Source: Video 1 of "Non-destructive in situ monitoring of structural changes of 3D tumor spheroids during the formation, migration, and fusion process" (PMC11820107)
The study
The authors build a low-cost device, a small first-surface mirror on a 3D-printed, magnet-held handle and frame, that sits in a 35 mm petri dish on a conventional inverted microscope. They use it to look at balls of cultured tumor cells (spheroids); the tumor line used in the paper is human prostate cancer DU 145.

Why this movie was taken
It demonstrates the use of the device. The bottom view is the x-y plane seen directly from below; the side view is the x-z plane, seen by way of the mirror. A xenon lamp lights the side view. This is light microscopy in colour with no fluorescent marker described, so colours do not report any molecule. Text cards in the movie announce steps; the opening one reads "First Step: Locate the Bottom-view of the Sample". No drug treatment is mentioned. The caption does not give the cell line, spheroid age, objective, frame interval or scale, and no clock or scale bar is visible in the first and last frames.

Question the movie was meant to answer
What can be seen of a spheroid in the bottom view and in the side view when this device is used?

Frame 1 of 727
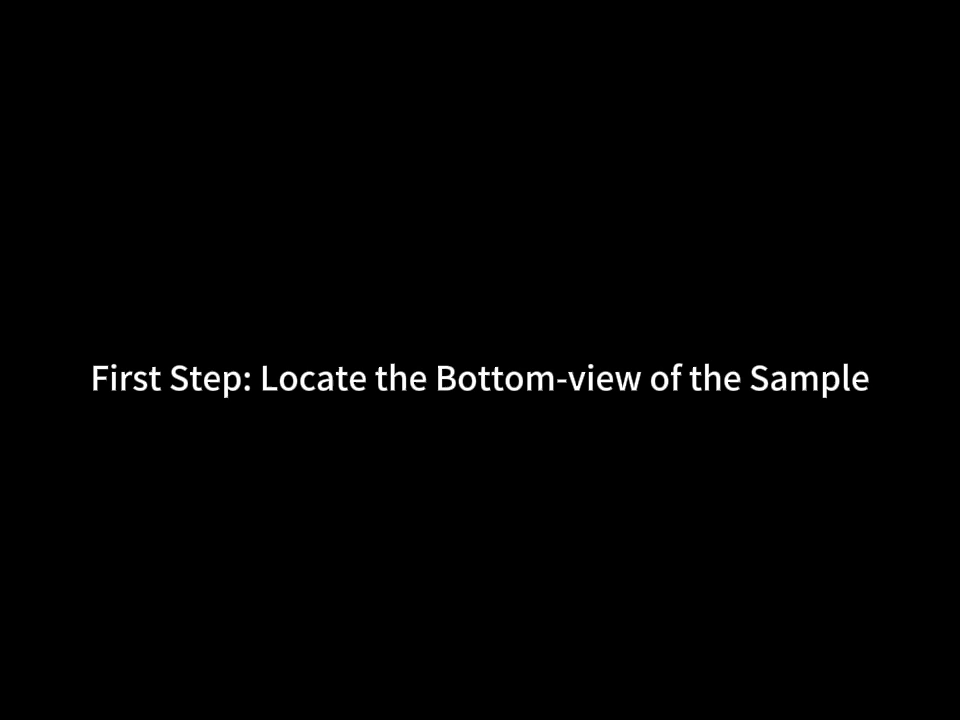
The system is a tumor spheroid, a ball of cultured cancer cells that hold one another more strongly than they hold their surroundings. The study used DU 145 prostate cancer cells, though the line in this movie is not stated. In spheroids generally, cells first gather loosely, then cadherin junctions and actomyosin contraction pull them into a compact, rounded mass. Oxygen and nutrients enter only by diffusion, so large spheroids tend to keep dividing cells at the rim and quiescent or dying cells in the core. On an adhesive surface, rim cells can grip through integrins and crawl outward, flattening the ball.

The spheroid's height and its contact with the substrate therefore say much about the balance between cohesion, adhesion and gravity. A view from below gives only the outline in x-y, in which a sphere, a dome and a flat disc can look alike. The mirror adds the x-z profile that can tell them apart.

No cells are visible yet: the frame is a text card announcing the search for the bottom view. The spheroid's size, compactness, attachment and viability are all unknown at this point. With no marker described, later frames can show form and opacity, but not molecular activity.

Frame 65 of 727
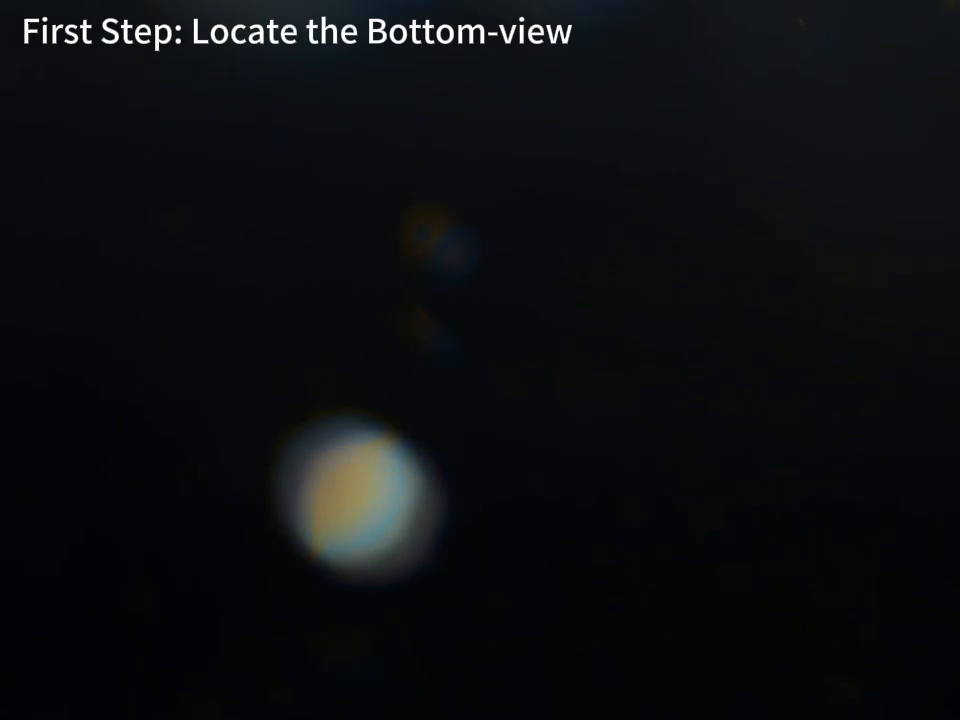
No cells can be resolved yet, but one compact bright body is a good candidate for the spheroid. The search for the bottom view has begun, and the body stands out in an almost empty dark field. A dense ball of cells scatters light strongly, because membranes, nuclei and organelles differ in refractive index from the medium, and a single mass would fit cells that have already cohered. It travels across the field together with two small faint specks, as objects in one dish would; a lamp reflection fixed to the microscope would not.

The overlapping discs are not two cell masses. The specks are doubled in the same direction, so successive pictures are being blended while the field moves.

The roundness cannot yet be taken as evidence of cortical tension or compaction, nor the tinted bands as a core and rim. No cell borders, loose cells or outgrowth at the edge can be resolved. Sharp focus on a cellular outline would settle what this is.

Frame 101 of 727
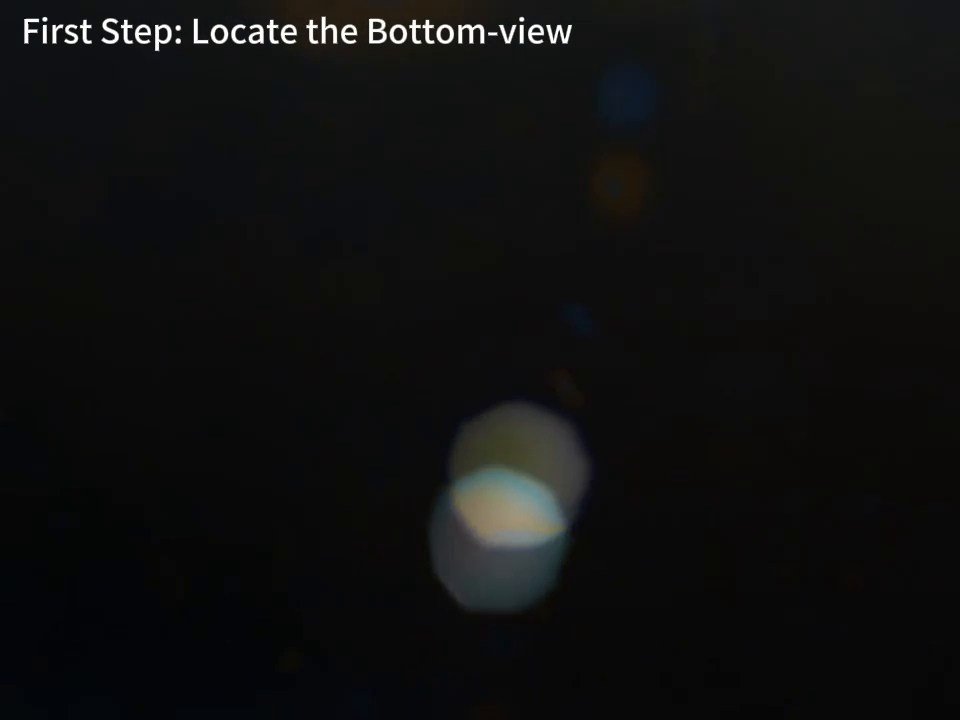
The bright body is now probably a compact spheroid: most of its cells seem to be held in one cohesive mass, with little outgrowth. In focus, it has a sharp, nearly round but slightly angular edge with a few irregular bumps, which may be surface cells or adhering debris. It moves together with a nearby rod-like fragment, so a lamp reflection is unlikely, although no cell borders prove it is cellular.

Three large hazy glows, a bright one between two dim ones, also enter at the edge of the field and withdraw while the body stays almost still. They are far out of focus and separate from it, so they are probably mirror images or reflections rather than other cell masses coming to join it.

The outline holds steady while in focus, as expected if junctions and contraction keep the mass compact over so short a time. Strong scattering hides the interior, so a smooth surface says nothing about a dying core. The final split into two discs is not fission or fusion: the fragment doubles in the same direction and both discs keep the same size, so successive pictures are blended during a move. Height and attachment remain unknown without a side view.

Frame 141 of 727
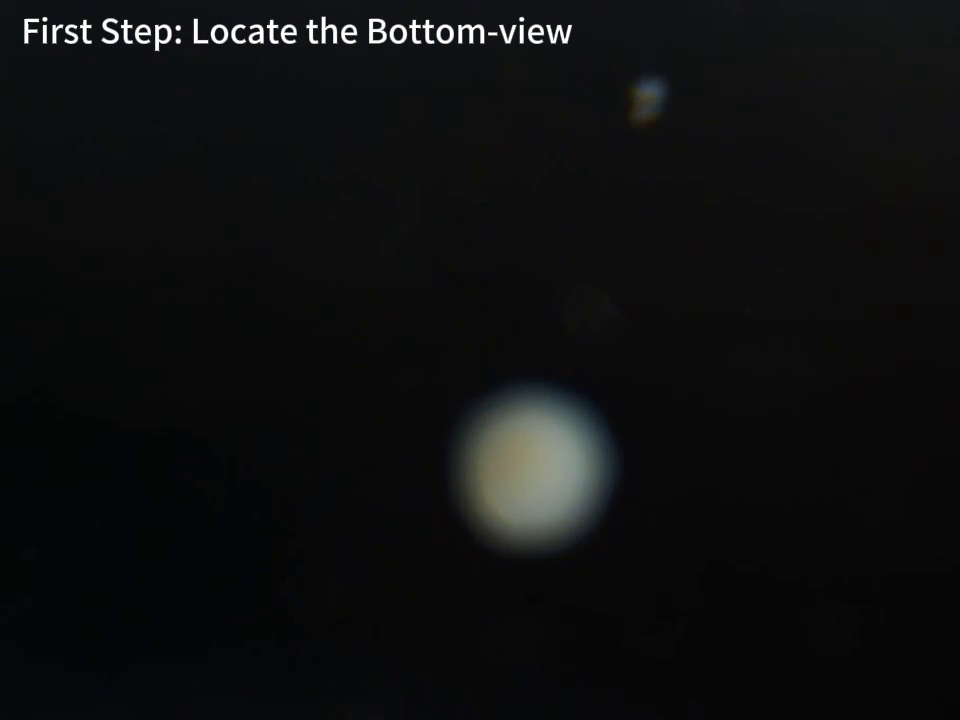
The cells show no detectable rearrangement here; what changes is the depth being viewed. After the doubled discs fall back into one body of the same size, it keeps its width and angular outline while sharp. Its edge then softens evenly as the nearby rod fades and a small object farther away sharpens. Rim cells crawling outward would advance as protrusions or a thin, uneven sheet, so this widening halo is defocus, not spreading. The small object lies at another depth and could be a cell clump or debris.

While sharp, the rim carries flattened stretches, one blunt corner and a few unevenly spaced bumps. Cohesion would normally smooth a cell mass toward a curve, so the facets suggest incomplete rounding or uneven packing, if this is the spheroid. The bumps could be surface cells or small clumps. With no cell borders resolved, the contour is not yet firm evidence of compaction.

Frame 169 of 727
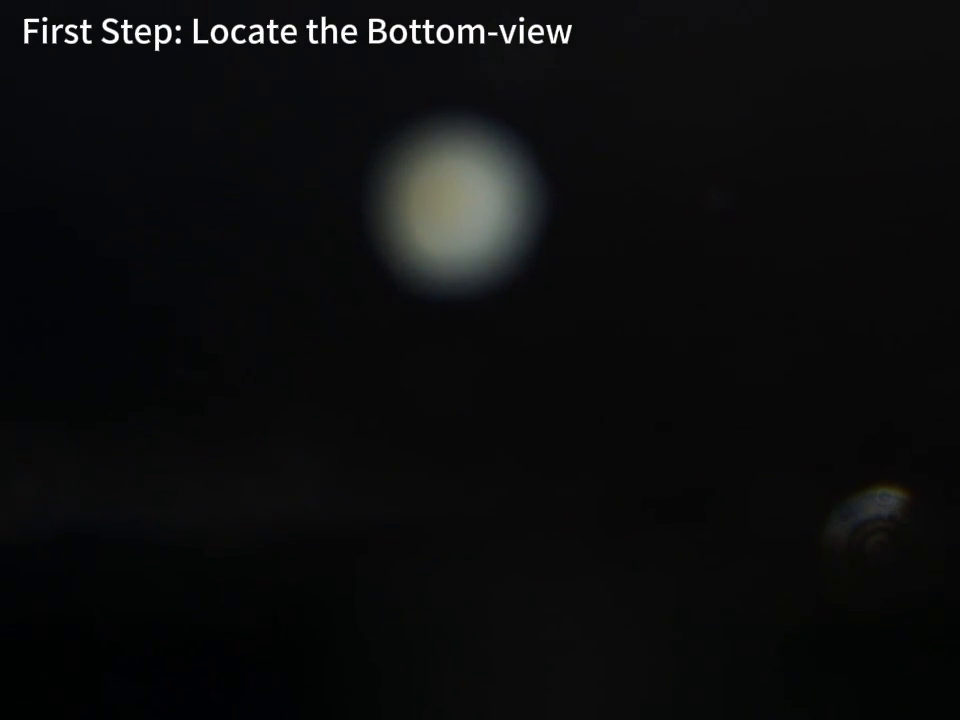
The cells show no detectable response; the whole scene has been carried sideways, and a new candidate for the spheroid has entered. The two overlapping discs midway are not spheroids fusing. Fusing spheroids would build a neck between them and round up into a larger body, generally over hours to days. Here each disc is dimmer, their light adds where they overlap, and one disc of the original size returns almost at once, so this is image doubling during the move.

The newcomer is a faint, curved rim bright on one side. A rounded cell mass lit obliquely could scatter light this way, mostly from its lamp-facing cells. Its concentric rings, however, also suit a bubble, a droplet or diffraction around debris, and I see no cell borders.

It shifts roughly with the disc, so motion alone does not separate specimen from reflection. Once movement stops, the disc only blurs slightly further, with no sign of outgrowth. Its identity, like any compaction or attachment, stays open.

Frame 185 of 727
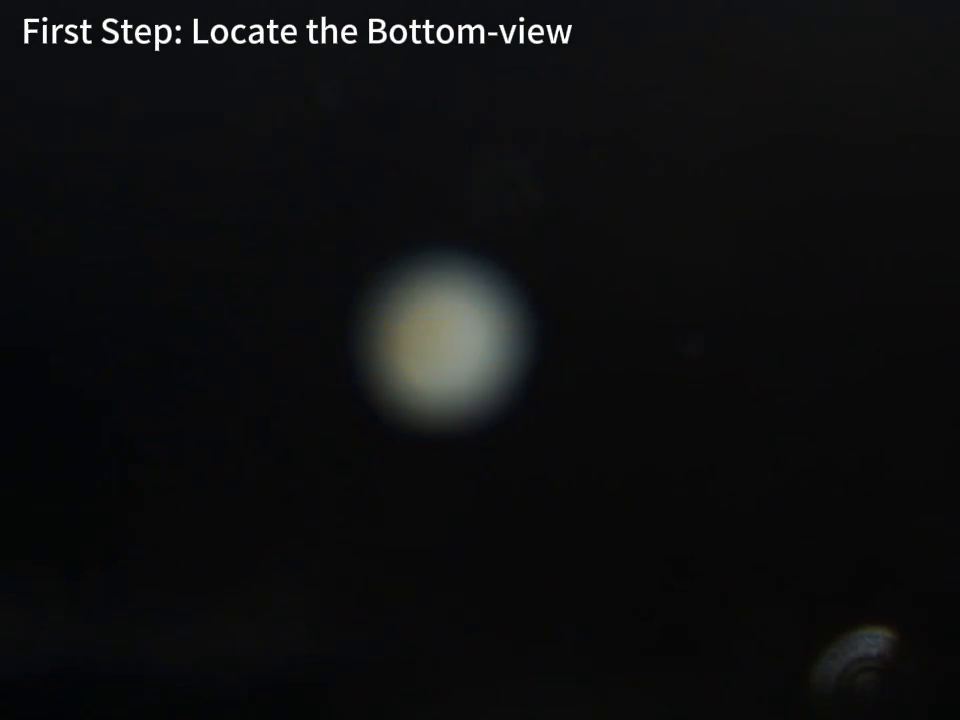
The cells show no detectable response in this interval; the dish is probably being moved again, in two quick shifts separated by a pause. The disc and the curved rim travel nearly the same distance in the same direction and keep their spacing. Crawling cells or a drifting spheroid would be unlikely to move in such close step over so short a time. This favours two things carried by the same dish over a lamp reflection fixed to the microscope, but a reflection off the dish or mirror could be carried along too.

The brief doubling affects disc and rim alike, which supports image blending during the move rather than division or fusion. Afterwards the disc has the same width and even, soft edge, with no sign of cells spreading or detaching, though blur would hide small protrusions. The rim still shows rings and no cell borders, so which object, if either, is the spheroid remains unsettled.

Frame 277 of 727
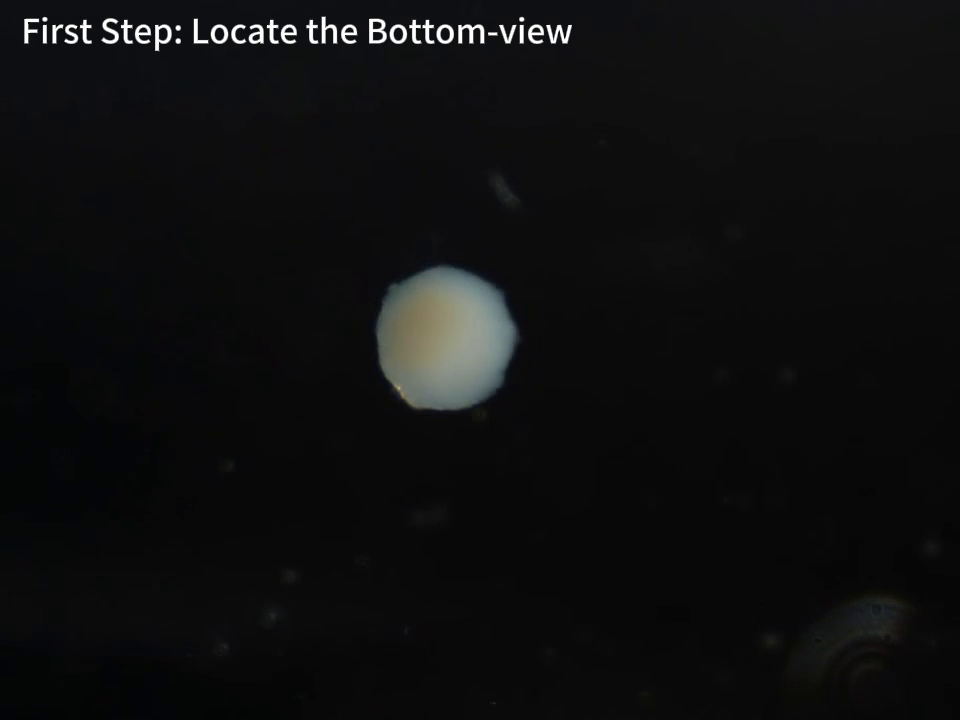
The cells show no detectable shape change; the body regains its outline because focus returns to its depth, slowly at first and then quickly. The apparent shrinkage is the blur disappearing, not compaction: the rod and scattered specks sharpen alongside it, and the edge returns at about the width it had in the earlier sharp view.

If this is a spheroid, its cells have stayed cohesive, with no outgrowing sheet at the rim, and the specks could be shed cells or debris near its depth. The same blunt corner and uneven small bumps come back in the same places on the edge, as expected of a real surface. The interior still looks smooth, whereas a surface of many cells often looks cobbled, but strong scattering could hide that relief. The tinted side could be shading or uneven lighting, so it does not show a dying core.

The curved rim widens and fades as the body sharpens, so it lies at another depth. Its rings are probably optical rather than cell layers, which weakens it as the spheroid candidate.

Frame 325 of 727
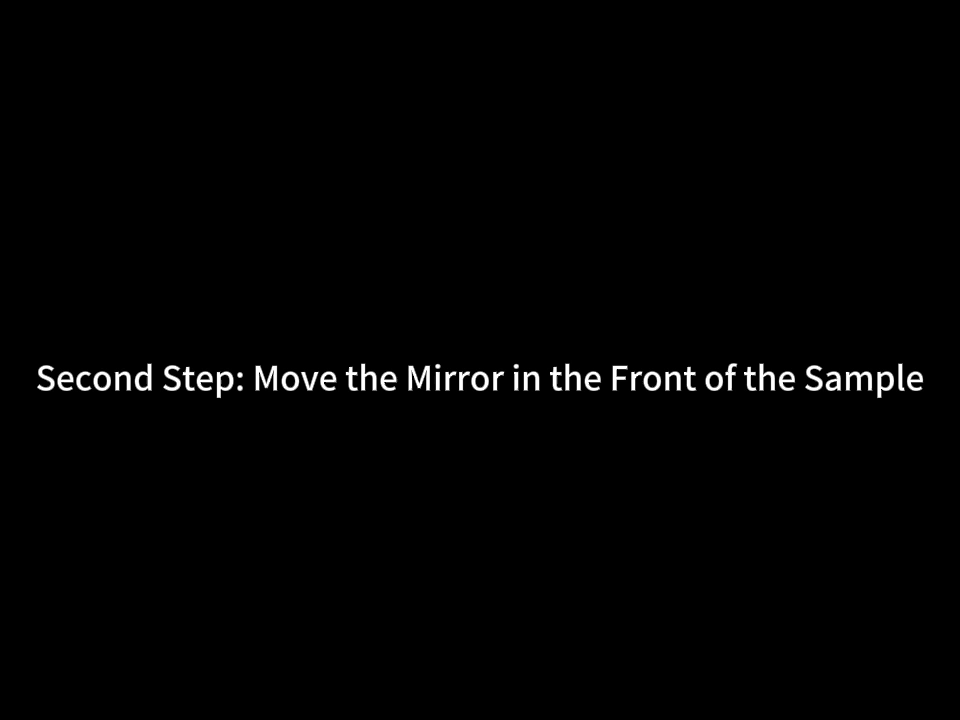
The cells hold their arrangement here. The body keeps its width, and its corners and small rim bumps stay in place around the edge, so no cells are seen crawling out, detaching or being drawn inward. Stable junctions could account for this, but so could the short time, since spreading or compaction usually takes hours. The small late shift carries the body, rod and floor specks by the same distance, so the dish was probably moved rather than the spheroid migrating. The curved rim moves on a slightly different path, so it is less tightly tied to the dish floor than they are.

The card now moves on to placing the mirror before "the sample", which implies that this centred, focused body is the spheroid. The irregular bumps fit surface cells or small clumps on a cohesive mass, although no cell borders confirm it.

The round outline still cannot distinguish a ball resting lightly on the dish from a dome whose basal cells have adhered and spread. The side profile should help separate them.

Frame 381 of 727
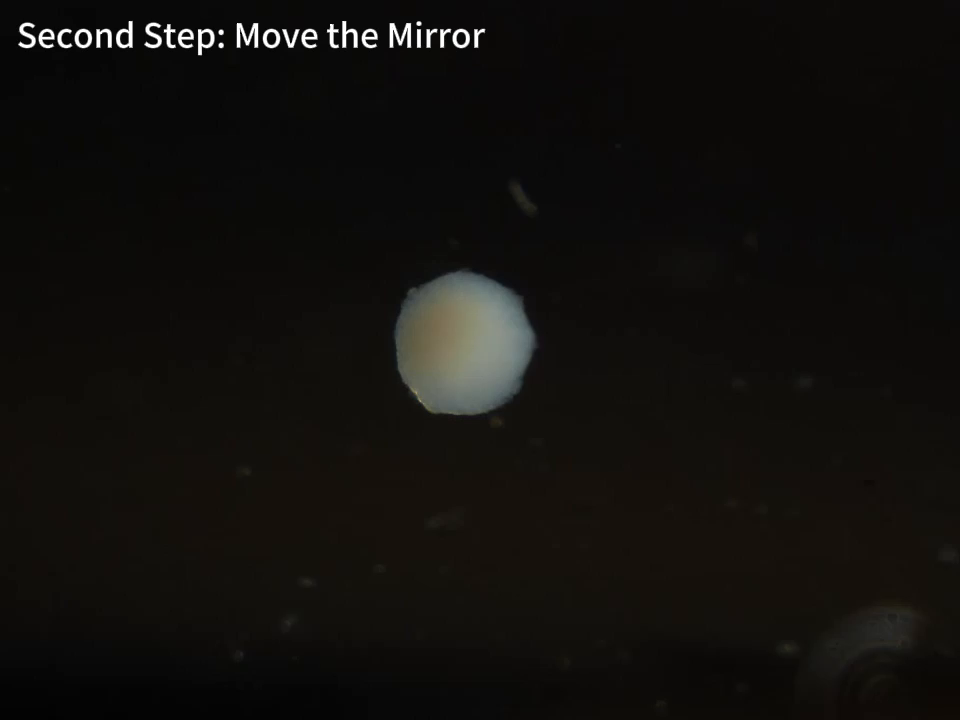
The cells show no detectable response between the title card and this view. The body is still a single compact mass in the same place among the floor debris, with the same angular outline and edge glint described earlier, and with no spreading sheet of cells or trail of shed cells. Its edge looks finely rough in sharp focus, with small irregular bumps, as expected if individual cells bulge from a cohesive surface, although cell borders remain unresolved.

The warm-tinted zone lies off centre and grades smoothly into the paler side. A core starved by diffusion would usually sit near the middle of a round spheroid, so uneven lighting or scattering is the likelier cause, and viability stays unknown.

The mirror and its side image are not yet recognizable. Moving it could stir the medium and roll or carry off a loosely resting spheroid, so staying put once it arrives would hint at attachment, though weight alone could also hold it.

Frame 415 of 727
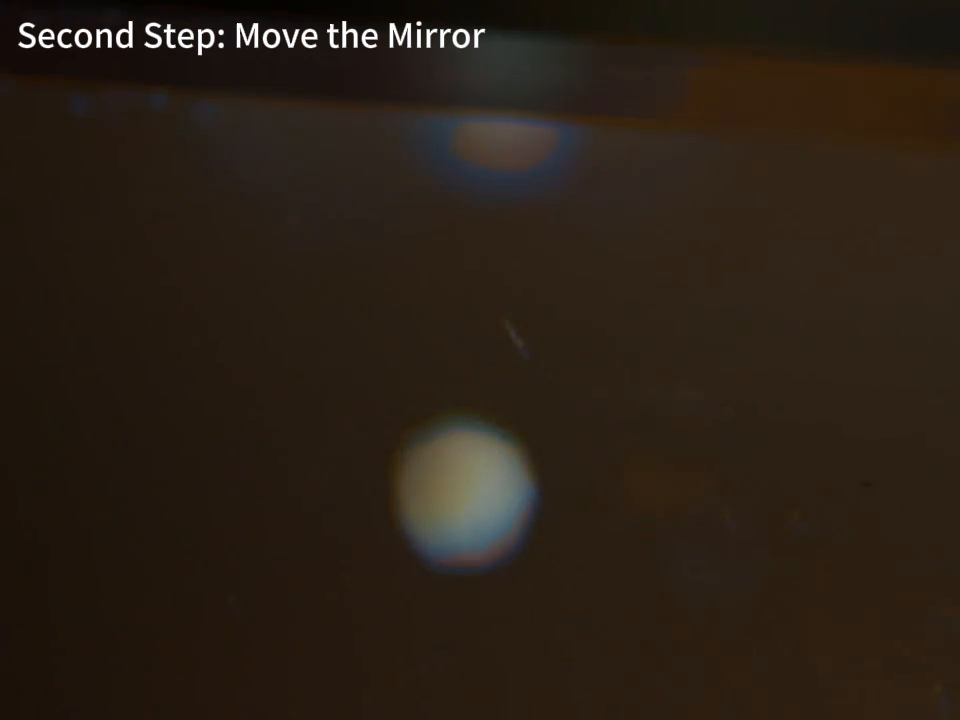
The spheroid stays one cohesive mass, but it is being shifted along the dish. Relative to the rod and a fragment on its other side, which keep their own spacing, the body first drifts slightly toward the incoming mirror. When the mirror's images enter, it has moved away by almost a third of its diameter, and it then partly returns. Earlier dish moves of more than a full diameter hardly changed its distance from the rod, so depth parallax does not explain this. Flow from the mirror probably carried it, which argues against firm integrin anchorage. No cells visibly detach, though blur now softens the rim.

The specks sharpen after the body's edge was sharpest. If they lie on the dish floor, the widest ring of cells sits above it, favouring a ball over a spread, adherent disc.

The bright patch at the mirror is probably the first side image, not another spheroid approaching to fuse. Its straight side follows the mirror border, so it is no evidence of a flattened base. Two dimmer hazy patches flank it and may be other masses farther from the mirror.

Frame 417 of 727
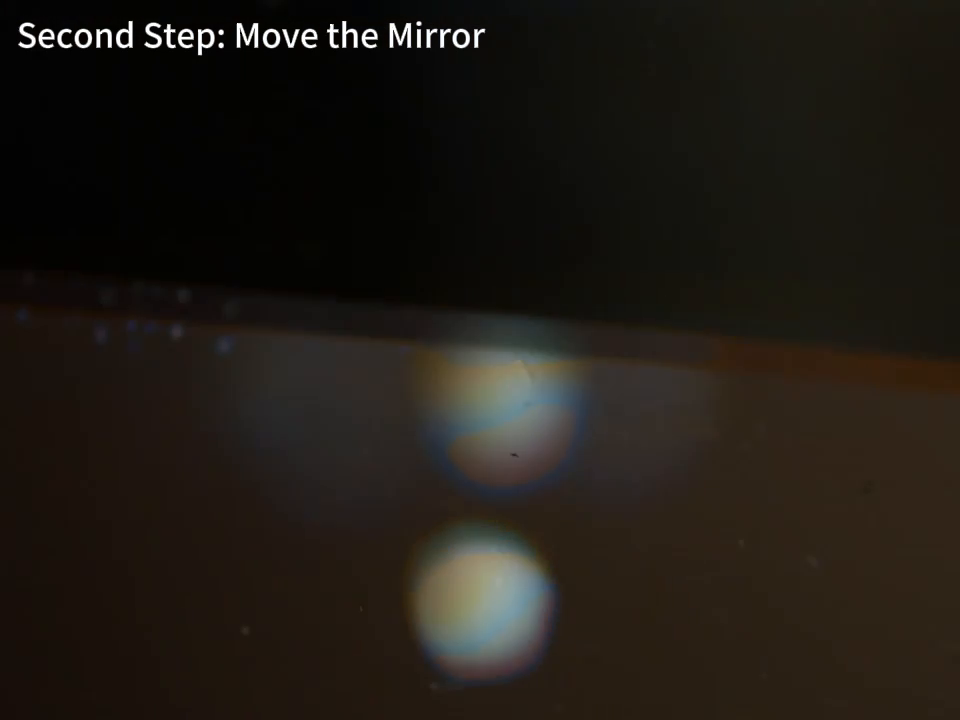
The spheroid is pushed farther along the dish without its cells coming apart. It now sits about half a diameter farther from the rod, and correspondingly closer to a fragment on its other side, away from the advancing mirror. Those two landmarks keep their spacing, so the body itself moved over the floor. Medium displaced by the mirror is the likely cause, though contact is not excluded because the path falls between two consecutive views. A ball with few firm integrin contacts could slide or roll this way while its junctions keep it whole. Parallax is unlikely, since larger dish moves earlier left its place among the debris almost unchanged.

The body keeps its width and shows no tearing or shed cells, though blended pictures soften its rim.

The patch beside the mirror enlarges and nears the body as the mirror closes in, supporting a side image rather than a second spheroid coming to fuse. Similar oblique tinted bands in both views are probably optical, not cell layers. The profile is too blurred to give height or a contact zone.

